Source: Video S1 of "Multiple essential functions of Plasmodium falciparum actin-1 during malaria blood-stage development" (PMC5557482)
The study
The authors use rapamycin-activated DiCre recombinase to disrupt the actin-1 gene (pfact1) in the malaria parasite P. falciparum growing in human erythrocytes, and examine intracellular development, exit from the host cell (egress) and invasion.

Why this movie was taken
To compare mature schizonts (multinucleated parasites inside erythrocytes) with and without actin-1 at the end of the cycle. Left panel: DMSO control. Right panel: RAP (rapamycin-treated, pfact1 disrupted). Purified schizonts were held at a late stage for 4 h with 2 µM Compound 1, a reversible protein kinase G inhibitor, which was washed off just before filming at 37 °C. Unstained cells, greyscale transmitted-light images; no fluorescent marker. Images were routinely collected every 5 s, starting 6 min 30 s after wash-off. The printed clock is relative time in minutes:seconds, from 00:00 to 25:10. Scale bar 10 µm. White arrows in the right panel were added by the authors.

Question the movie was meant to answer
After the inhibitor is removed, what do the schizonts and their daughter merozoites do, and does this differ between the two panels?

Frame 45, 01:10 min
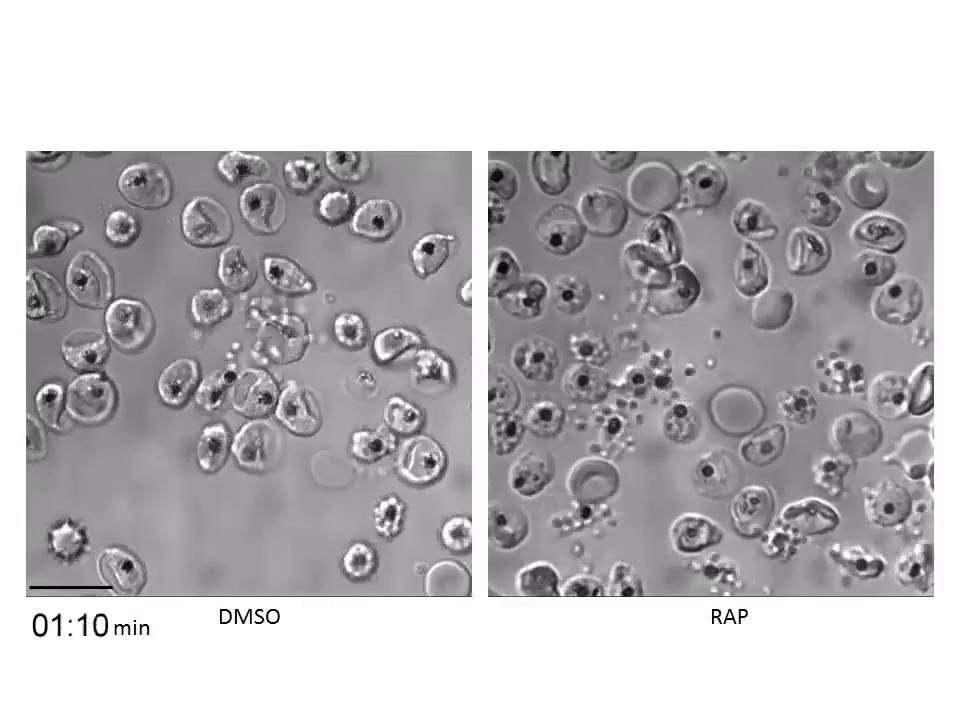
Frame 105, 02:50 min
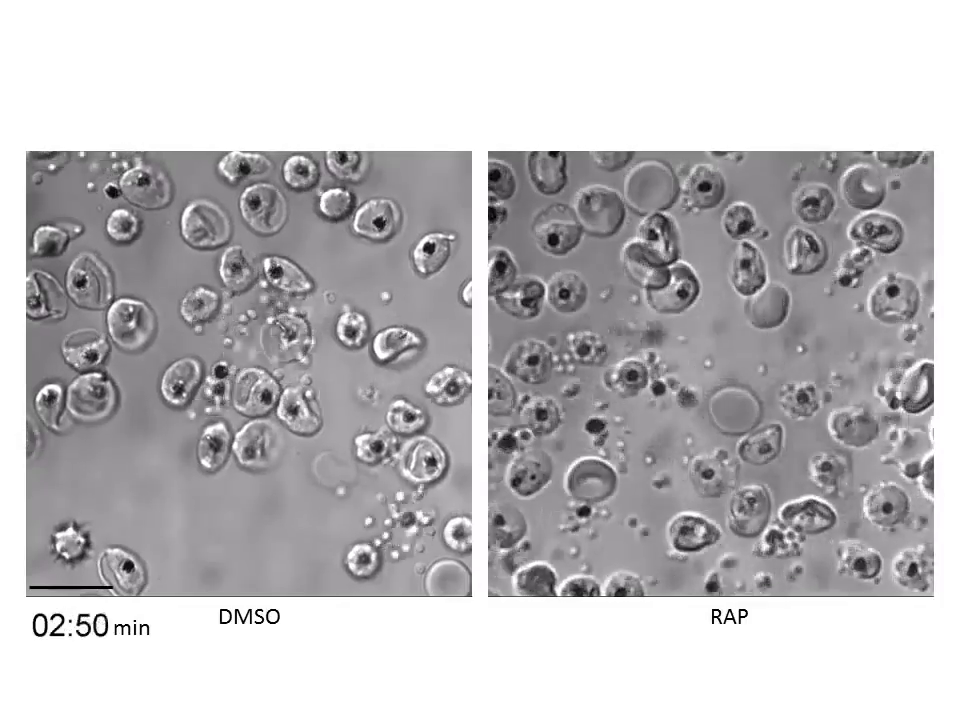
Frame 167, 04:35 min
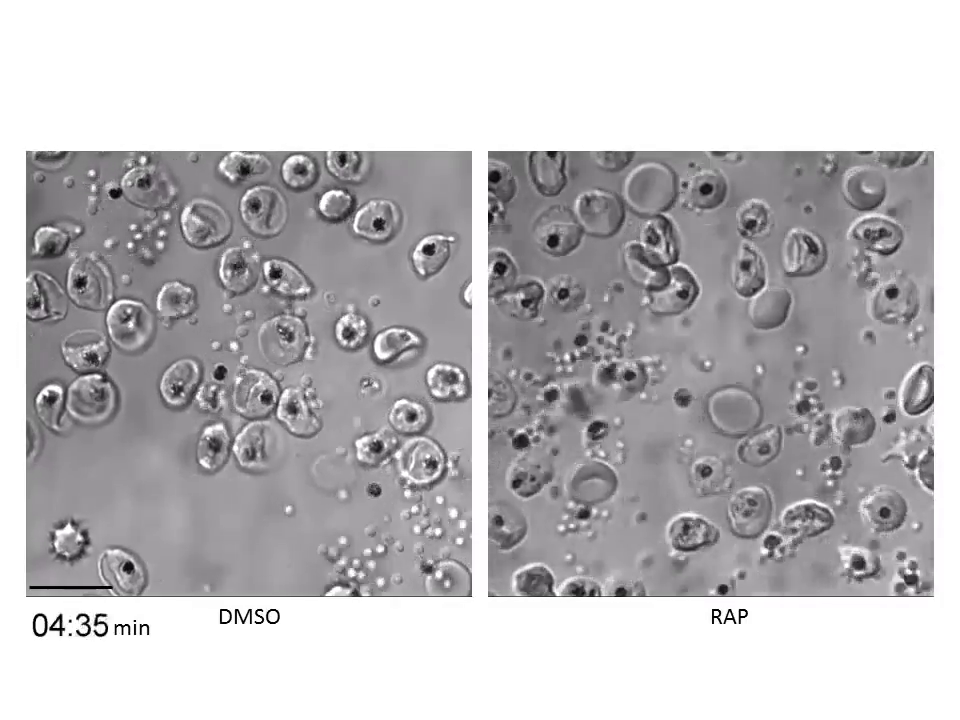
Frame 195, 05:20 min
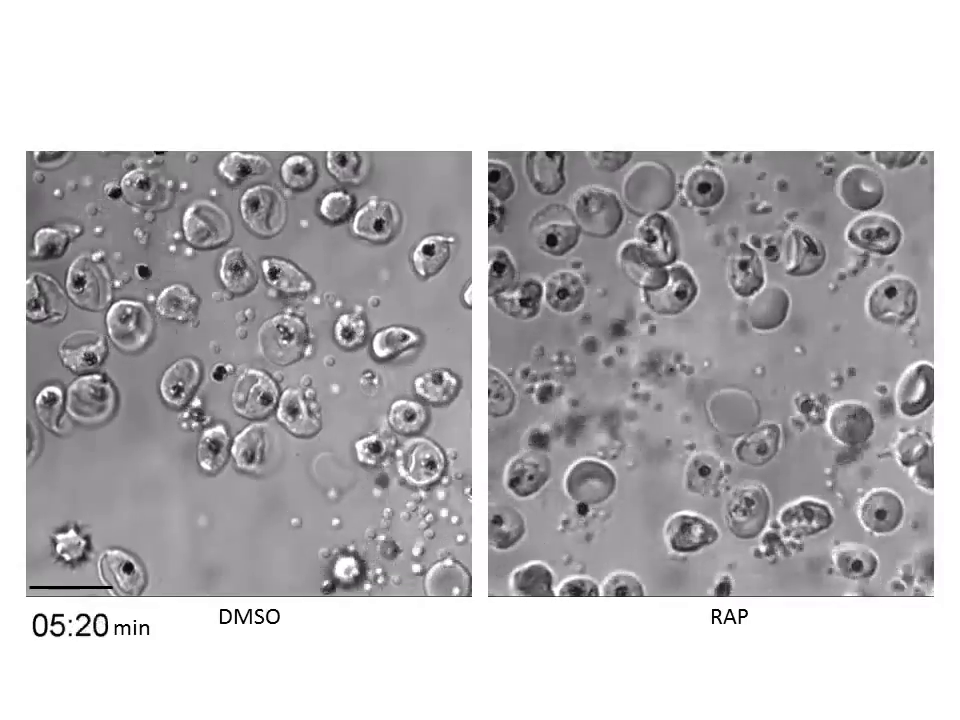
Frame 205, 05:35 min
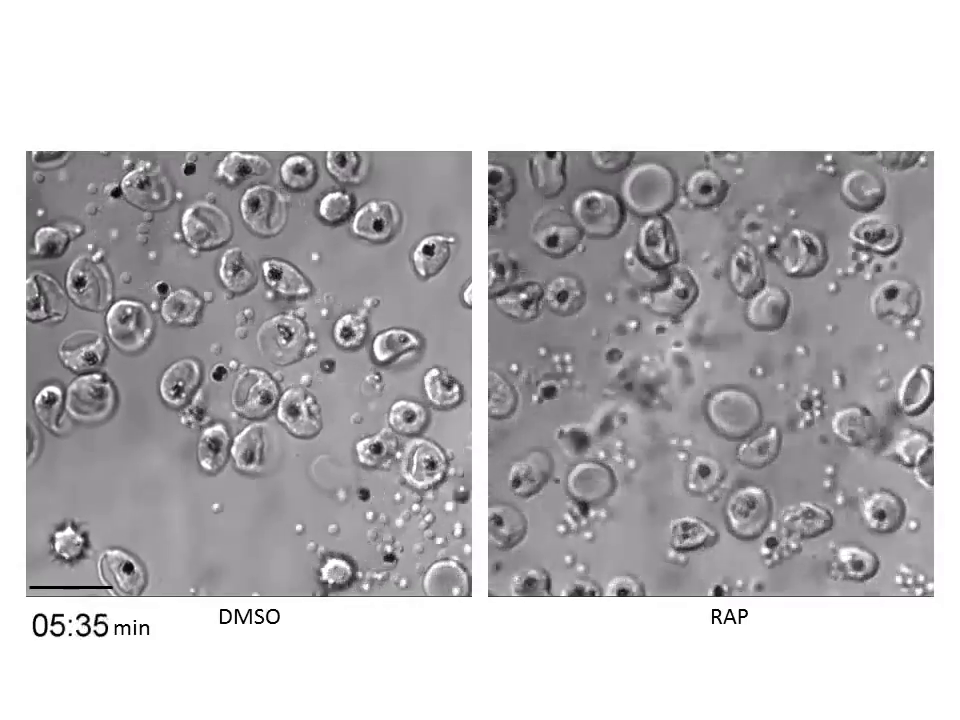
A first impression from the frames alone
RAP rosette with no clear host outline holds rigidly for minutes, then breaks up within about 5 s, as if enclosed by a surviving inner membrane. Seen: merozoites stand out around pigment without an obvious erythrocyte rim from about 01:25, keep their arrangement through 04:15, and break up just after 04:25. Established: the vacuole membrane normally fails before the erythrocyte membrane, and protease inhibition can yield merozoites still wrapped in one membrane. Inference: some apparently retained RAP broods may be held by an unruptured membrane, not by cytoplasmic links. That would be a second cause of bunching, opposite to the usual membrane order if the wrapper is the vacuole.

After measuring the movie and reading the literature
Parasite rosette was probably just about to burst
A rosette of malaria parasites lacking actin-1, suspected of being held by an unusual surviving inner membrane, is most simply an infected red cell about to burst: it broke up in one 5-second step, and one of four control cells examined also held for over a minute without a smooth outline and then burst.

The membrane that held this brood cannot be identified: nothing is stained, and the labelled-membrane test cannot be run here. What can be said is that the rosette is real, and that late egress explains it without a surviving inner membrane.

Seen in one RAP brood: an outer arc about 3 µm from the pigment at the start, a loss of that arc by about 45 s, a compact stable stretch from about 02:50, and break-up between two successive 5 s images at about 04:25. The arc is faint, about 3 SD above empty background, whose highest value nearly reaches it. Three static red cells stayed in similar focus while it disappeared, so general defocus is unlikely. Calling the arc the host membrane is an inference. The claim of an unchanged arrangement from 01:25 is too strong: earlier images match only moderately, debris crosses, and compression freezes still regions.

I compared eight bursting cells chosen by eye, four per panel. One of four DMSO cells looked like a mulberry without a smooth outline, held for at least about 65 s and then burst in one step. Two DMSO cells stayed smooth to the burst and one lost its smooth outline only about 10 s before. Two of the four RAP cells, including the rosette, had no clear outline before break-up, and two kept one. So this appearance occurs with actin-1 present, but it is the minority course, and these numbers cannot compare the panels. Abrupt break-up is less special: all four DMSO cells and two of four RAP cells lost their pattern at the burst step. The other RAP cells took longer. A DMSO brood in Video S2 also bursts, but its clip is too short to test the hold.

Published egress supplies a sufficient route. Schizonts lose contrast and merozoites become more visible before erythrocyte rupture, in mock-treated parasites too (PMC5500368), and pre-egress shape changes last about 7 min (PMC3564835). One point fits less well: vacuole rupture is said to raise merozoite motility, and little motion is seen here. The vacuole may have been intact within a faded host cell, or compression may hide movement.

The source paper reports explosive egress in both populations and conjoined RAP clusters attached to the food vacuole, supported by staining and electron microscopy. None of its figures that I opened shows the bounding membranes of a brood like this. The rosette's pigment comes free, so it is not a clear example of those clusters, and it does not establish a second cause of bunching. I put ordinary late egress at about 80% and the reversed membrane order at about 6%.

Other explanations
1. Erythrocyte membrane gone first, vacuole membrane alone holds the brood (first reader): about 6%. For: no visible outline after about 45 s; little motion. Against: a faded outline does not show a lost membrane; 1 of 4 controls behaves similarly; no separate outer rupture was noticed in the frames viewed. Not excluded. 
2. Cytoplasmic links, as in the paper's conjoined clusters: about 6% for this brood. For: such links are shown in RAP parasites by the paper. Against: one-step break-up with pigment coming free. A neighbour at (797,385) opens gradually and stays round its pigment. Some merozoites of the rosette could still be linked after the burst; this was not resolved. 
3. Both membranes already ruptured but loosely retaining merozoites: about 3%. Against: SERA5-null broods of that kind disperse over minutes. 
4. Focus, debris or compression artefact: about 2%. Debris crosses at frames 73 and 89, but pigment and merozoites are really displaced at frame 165. 
About 3% is left for none of these.

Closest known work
Nearest opened: PMC5500368 (passages). Same: contrast loss and sharper merozoites before erythrocyte rupture, in mock-treated as well as SERA5-null parasites. Differs: SERA5-null broods rupture early and disperse over minutes inside partly ruptured membranes. 
PMC3564835 (passages): pre-egress shape changes to a 'flower' stage lasting minutes; no actin knockout. 
PMC10325081 (passages): vacuole leakage and rupture, then erythrocyte membrane poration and rupture; LCAT-null clumps are another defect. 
PMC5380091 could not be opened; only its title was seen. 
Left as new: one unlabelled actin-1-null example of this stage, with nothing established beyond those papers.

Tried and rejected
The automatic burst detector was rejected: it put this rosette's burst at frame 93, and a DMSO focus jump at frame 697 gave many false bursts. A full radial profile was obscured by debris and neighbours, so only the open upper-right sector was used. One position in the first burst montage (850,412) was not a bursting cell and is not counted. For R3 the correlation metric gives no clean burst (0.92 to 0.36 over many steps). My first claim that the control was decisive is withdrawn: it is 1 of 4. One search for merozoites released within a vacuole membrane returned no close match, a weak negative.

